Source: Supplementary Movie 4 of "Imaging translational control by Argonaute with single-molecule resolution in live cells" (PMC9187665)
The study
The authors build a reporter mRNA whose translation and whose binding by a chosen protein can be seen together in living human U2OS cells, and use it to study Argonaute2 (Ago2), a core protein of the microRNA pathway.

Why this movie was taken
It is a sample long track of a single reporter mRNA in a cell expressing tetherable Ago2. Red is mRNA (JF646 HaloTag-MCP on MS2 stem loops). Green is translation (Cy3 anti-FLAG Fab on the FLAG-tagged nascent protein; unbound Fab and finished protein also carry this label). Blue is λN-EGFP-Ago2, which can bind the mRNA's 15 BoxB stem loops. Single panel; a red circle, not explained in the description, appears to mark the tracked mRNA. No drug is mentioned. Whole-cell volumes were imaged every 10 s for mRNA and every 100 s for translation and Ago2, for a stated 75 min. The file has 54 frames, so the interval per frame is uncertain. No clock or scale bar; the stated frame size (0.6 µm) seems too small for this view.

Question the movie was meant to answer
How do the translation and Ago2 signals at one mRNA behave over time?

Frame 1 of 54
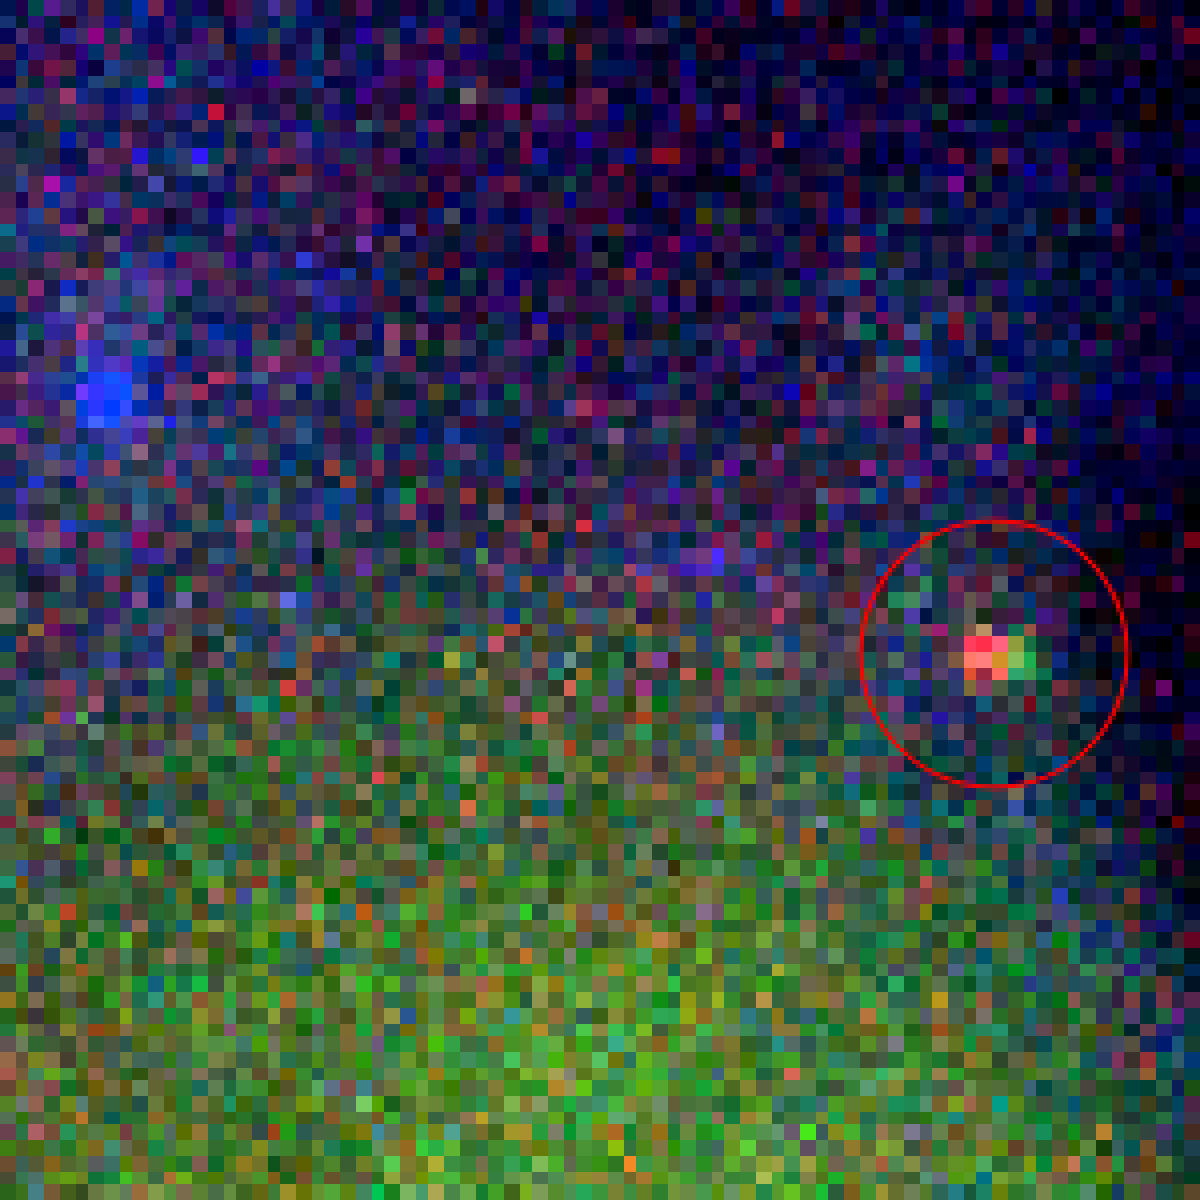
The tracked reporter mRNA is being translated now, with little or no tethered Ago2 detectable on it. In the cytoplasm near what is probably the cell edge, its MCP-labelled spot overlaps a Fab signal, as expected when ribosomes carry FLAG-tagged nascent chains that Fab binds as they emerge. The Fab peak lies slightly to one side, which could reflect polysome extension, but also motion between exposures or imperfect channel alignment.

Normally a microRNA guides Ago2 to its target, and Ago2 recruits GW182/TNRC6 and the CCR4-NOT deadenylase, which repress translation and promote decay. Here the λN peptide bypasses the microRNA by holding Ago2 directly on the BoxB loops. The experiment asks whether Ago2 accumulates on this one molecule and whether its ribosomes are then lost.

The Ago2 signal is diffuse through the cytoplasm, with one distinct focus far from the tracked mRNA and no clear MCP partner; it may be a P-body or another Ago2 cluster. Diffuse Fab signal rises across the neighbouring region, where Ago2 looks relatively weak. This is probably the nucleus, since Fab is small enough to enter and finished FLAG-tagged protein may collect there, so that haze does not report active translation.

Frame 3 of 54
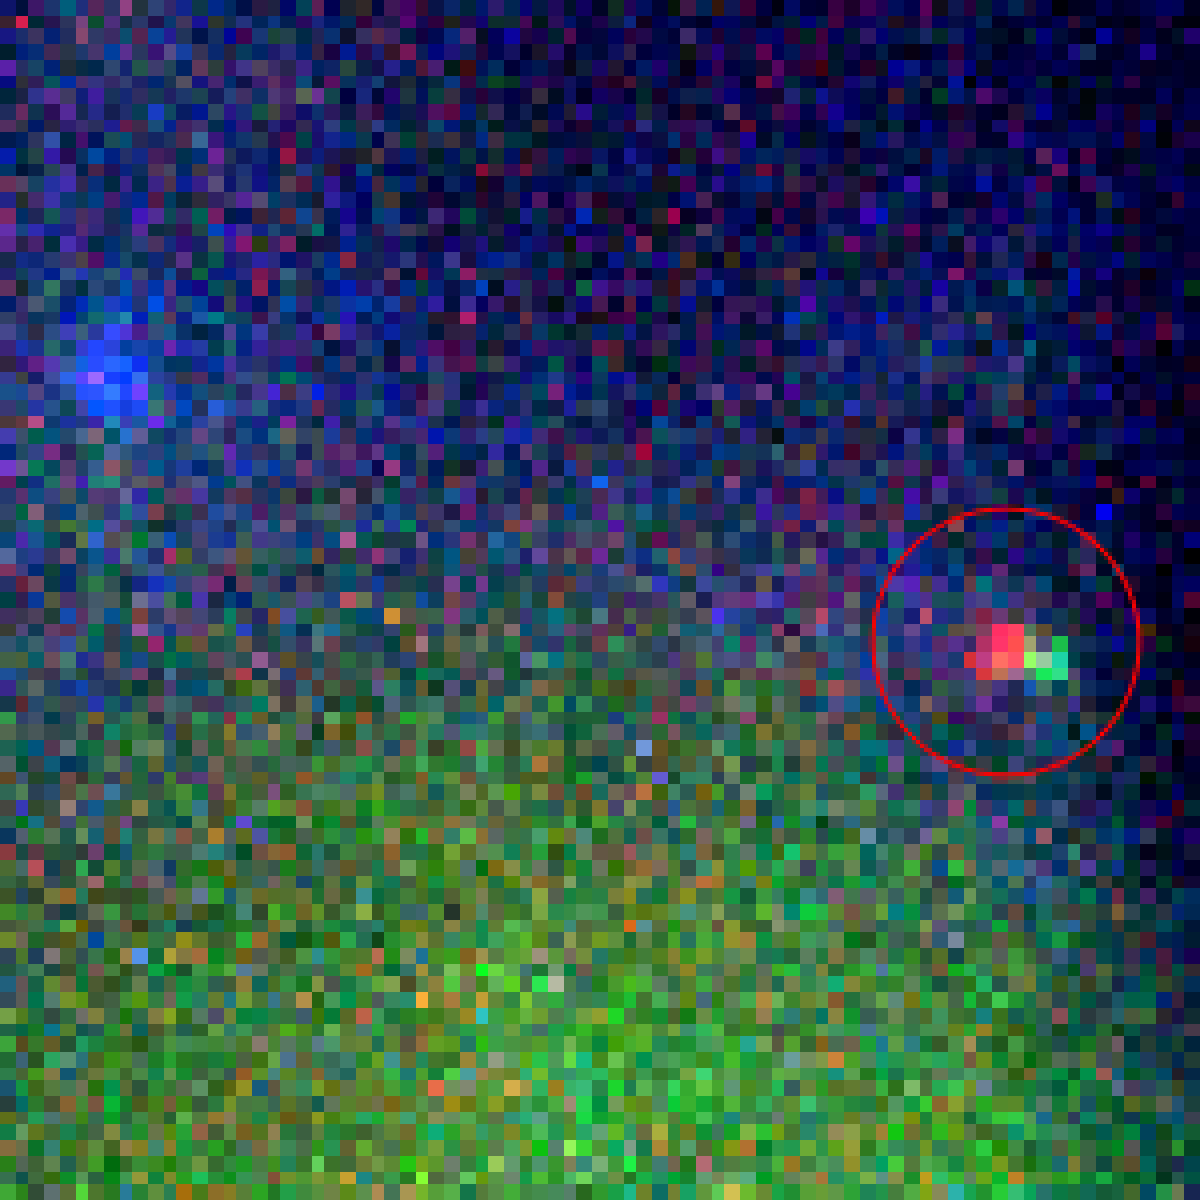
The tracked mRNA remains in a translating state, and the first hint of tethered Ago2 appears on it without lasting. The Fab signal stays paired with the MCP spot in all three frames, so FLAG-tagged nascent chains are still present. A ribosome moving at about 10 amino acids per second, the rate reported for a similar FLAG-KDM5B reporter (PMC6816579), needs roughly 3 minutes to cross this coding sequence. That is about the time elapsed, so the signal could still come partly from ribosomes already loaded and does not prove fresh initiation.

The Fab peak lies on the same side of the mRNA, toward the probable cell edge, each time. That consistency weakens random motion between exposures as the explanation and favours a fixed channel offset, or perhaps a stable polysome arrangement. A weak Ago2 signal coincides with the Fab peak in the middle frame but is close to background now, so brief or low BoxB occupancy is possible. The pair has barely moved, suggesting constrained motion, possibly from polysome bulk or local attachment.

The distant Ago2 focus also persists, which suits a stable assembly such as a P-body, and it remains well apart from this mRNA.

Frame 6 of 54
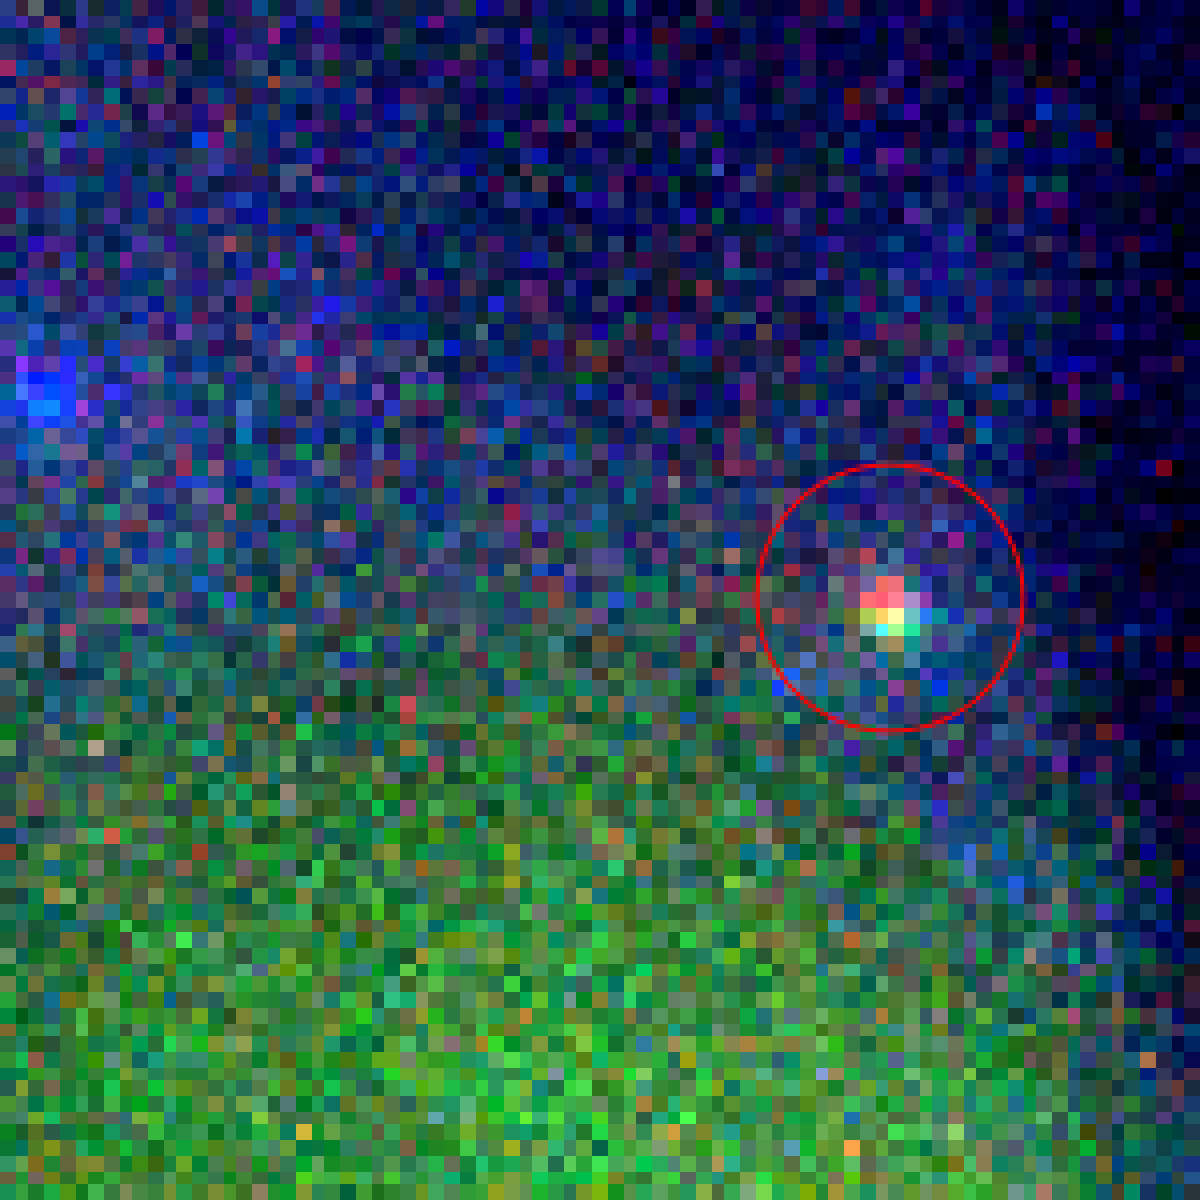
The reporter mRNA is still being translated, and weak tethered Ago2 now appears on it repeatedly. Fab signal stays with the MCP spot throughout; it is strongest two frames ago and about a quarter lower now, which one dip cannot yet explain. At roughly 80 to 100 s per frame, translation has lasted about 7 to 8 minutes. Some fresh initiation is likely at the usual elongation rate, but slow run-off is not excluded: in a companion cell with the same reporter and Ago2, many Fab spots persist more than 15 minutes after harringtonine blocks initiation.

The Fab peak still lies off the MCP spot, mostly on the edge-facing side, though the direction and distance vary. A fixed channel offset remains the best explanation for the average displacement, with motion between exposures or a flexible polysome adding scatter.

The mRNA moves inward, but the distant Ago2 focus shifts the same way by a smaller amount. Part of this is probably cell or stage drift, leaving modest motion of the mRNA itself.

The Ago2 signal on the mRNA shares the Fab displacement in two of these three frames, including now. Signal returning to the same place fits a few λN-Ago2 copies on the BoxB loops better than noise, but it is not yet a steady load.

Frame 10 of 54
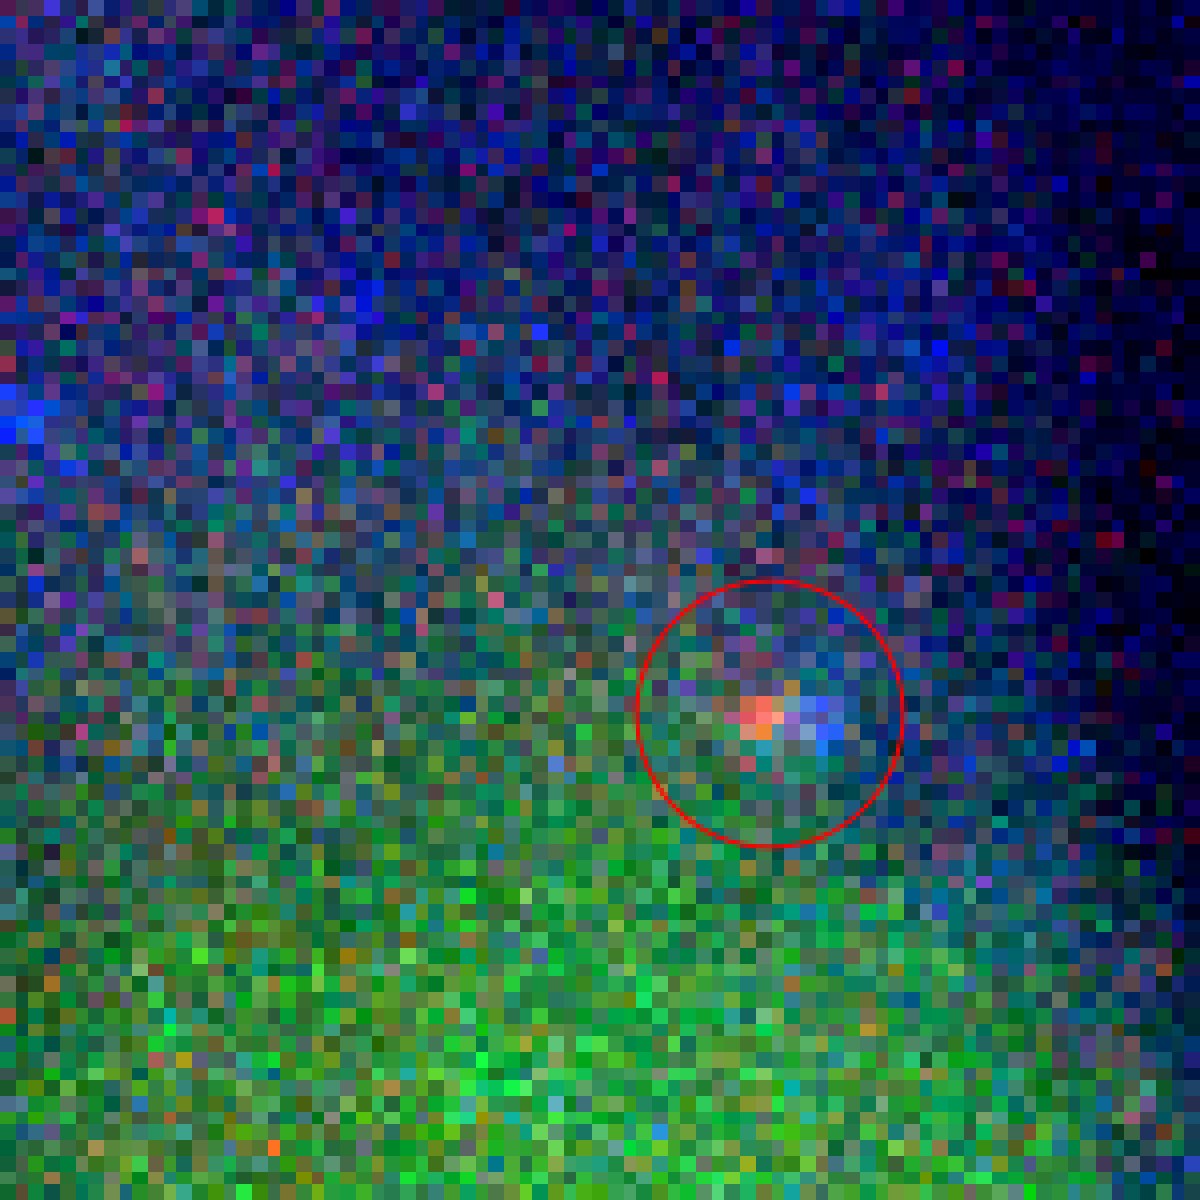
Tethered Ago2 is probably on the reporter mRNA now, while its translation has weakened. Ago2 signal sits with the mRNA in the first three of these frames, displaced as the Fab peak is, so the two labels probably coincide on one molecule. In the last frame a brighter Ago2 patch lies on the cell-edge side, farther out than that shared displacement explains. Motion between exposures or a separate Ago2 particle nearby could account for it; another small Ago2 focus is already close beside the mRNA in the middle two frames.

The Fab signal holds at about half of its earlier maximum for three frames and then drops to roughly a quarter. Fewer ribosomes probably carry nascent chains than at the start, although the mRNA is entering higher Fab background, which makes the last value less certain. Some signal remains, so silencing is not complete. The timing, with Ago2 present as Fab falls, is what Ago2-driven repression would give, but it cannot show cause on one molecule.

The mRNA travels steadily toward the probable nucleus, much farther than the distant Ago2 focus shifts, so drift alone does not explain its movement. It stays cytoplasmic as far as can be judged.

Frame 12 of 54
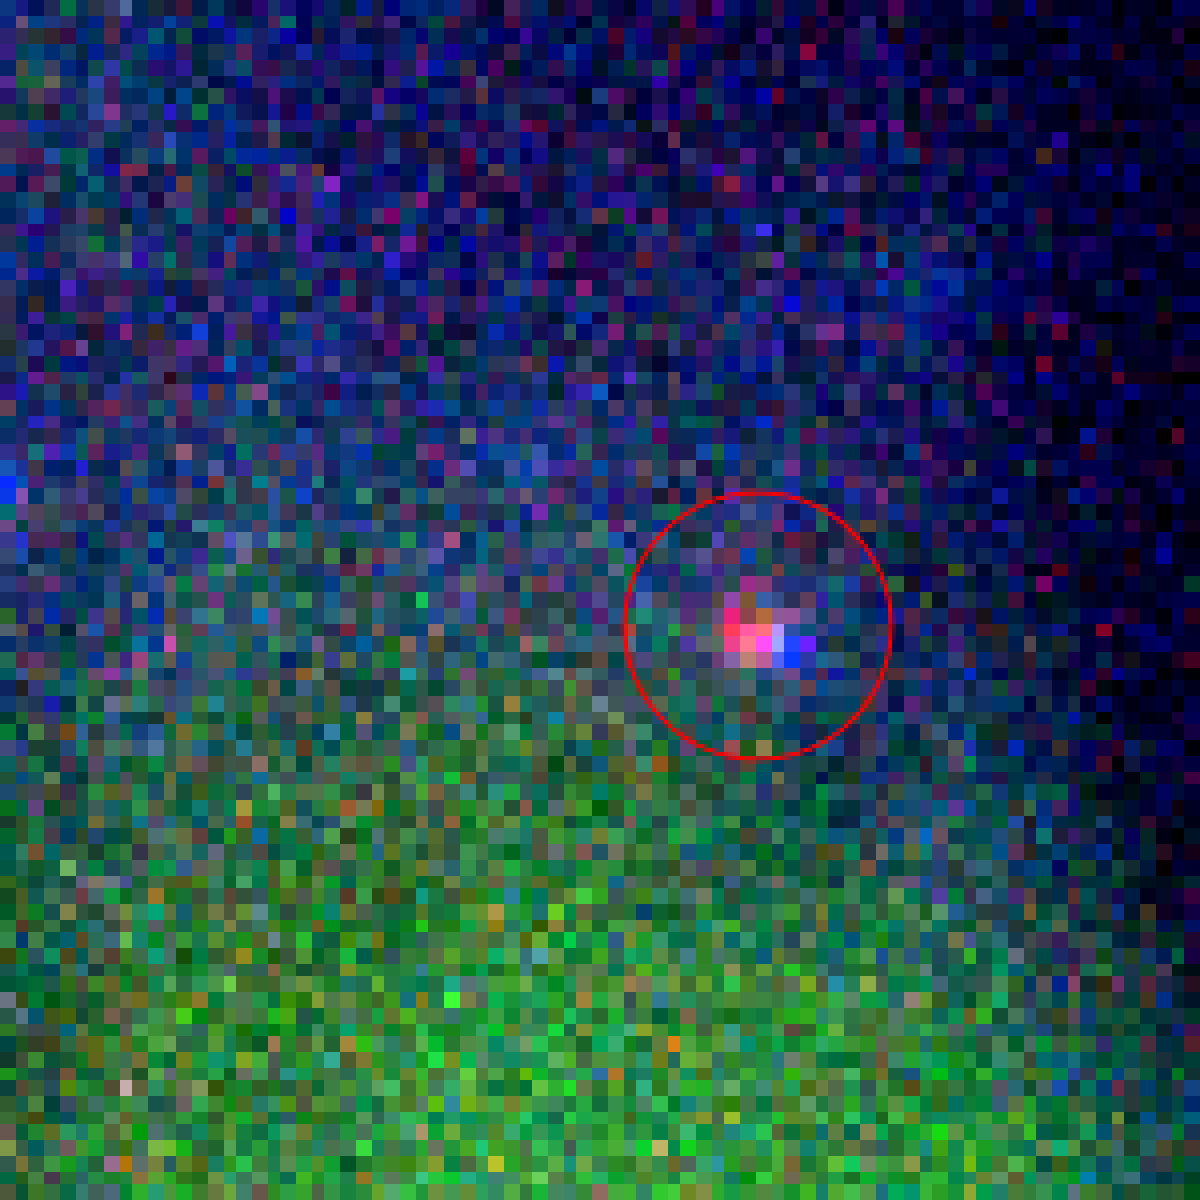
A bright Ago2 signal now coincides with the reporter mRNA, and translation stays low. The Ago2 patch lies clearly beyond the mRNA one and two frames ago, then closes up. By the end it is displaced from the MCP spot only as far as the Fab signal usually is, so it overlaps the mRNA within the resolution. It is much brighter than the Ago2 seen on the mRNA earlier. Several λN-Ago2 copies loading the BoxB loops would explain this, but so would an Ago2 particle arriving beside an mRNA that already carries a few copies. The mRNA has reversed and moves away from the probable nucleus while the distant Ago2 focus moves the opposite way, so shared drift does not bring them together.

Translation is reduced rather than shut off. Fab signal rises slightly and falls again, staying at roughly a quarter to two-fifths of its early maximum. Fab background is lower in the last frame, so poor contrast does not explain the low value well, and fewer ribosomes are likely.

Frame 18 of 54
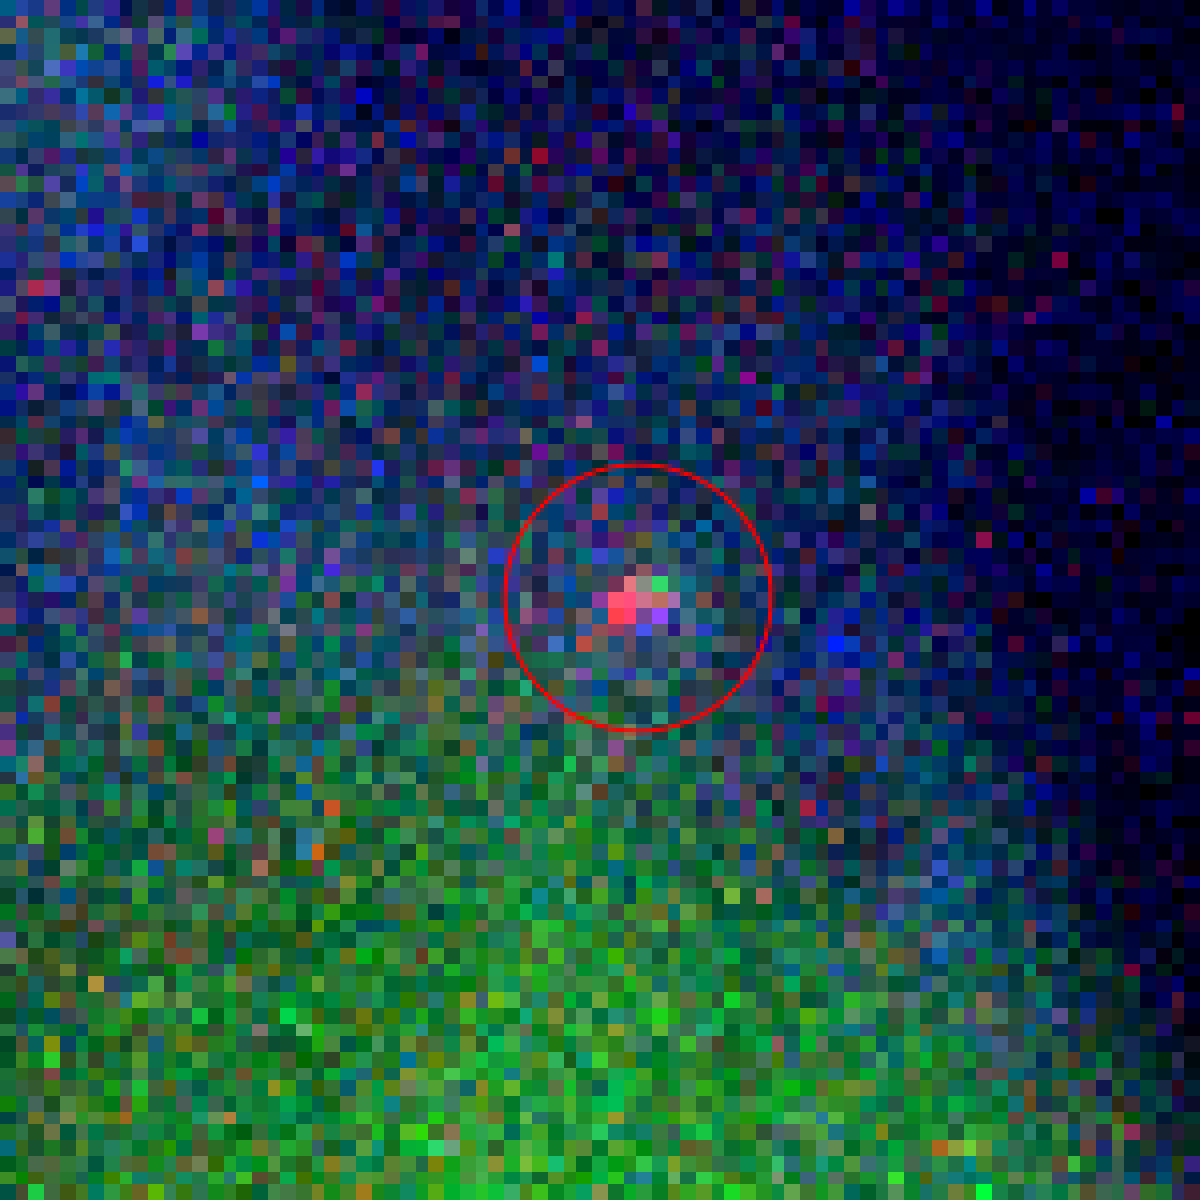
The bright Ago2 body parts from the reporter mRNA, while weak Ago2 signal remains on it and translation continues to fade. The Ago2 signal coincides with the mRNA for two more frames. The mRNA then moves inward and the bright focus is left behind toward the cell edge, separated by a widening gap until the mRNA turns partly back. A separate Ago2 particle, perhaps a P-body, that docked or passed close would explain this; shedding of a multi-copy Ago2 cluster is also possible. Identity across frames is uncertain, because other Ago2 foci lie nearby. Weaker Ago2 signal stays at the mRNA with the same displacement that Fab shows in the last three frames, at about the level seen before the bright body arrived, so low-level tethering is likely.

Fab signal runs at about an eighth to a quarter of its early maximum and almost disappears one frame ago. A small Fab signal now reappears beside the spot, confined to a few pixels, so a few ribosomes probably remain. The overall course is a gradual decline from about 4 minutes to 24 to 28 minutes, with Ago2 on or near the mRNA for much of it. Lower initiation followed by run-off would fit: in the companion harringtonine cell, Fab spots also take tens of minutes to fade. The diffuse Fab haze in the probable nucleus hardly changes, so bleaching of the label does not explain the loss.

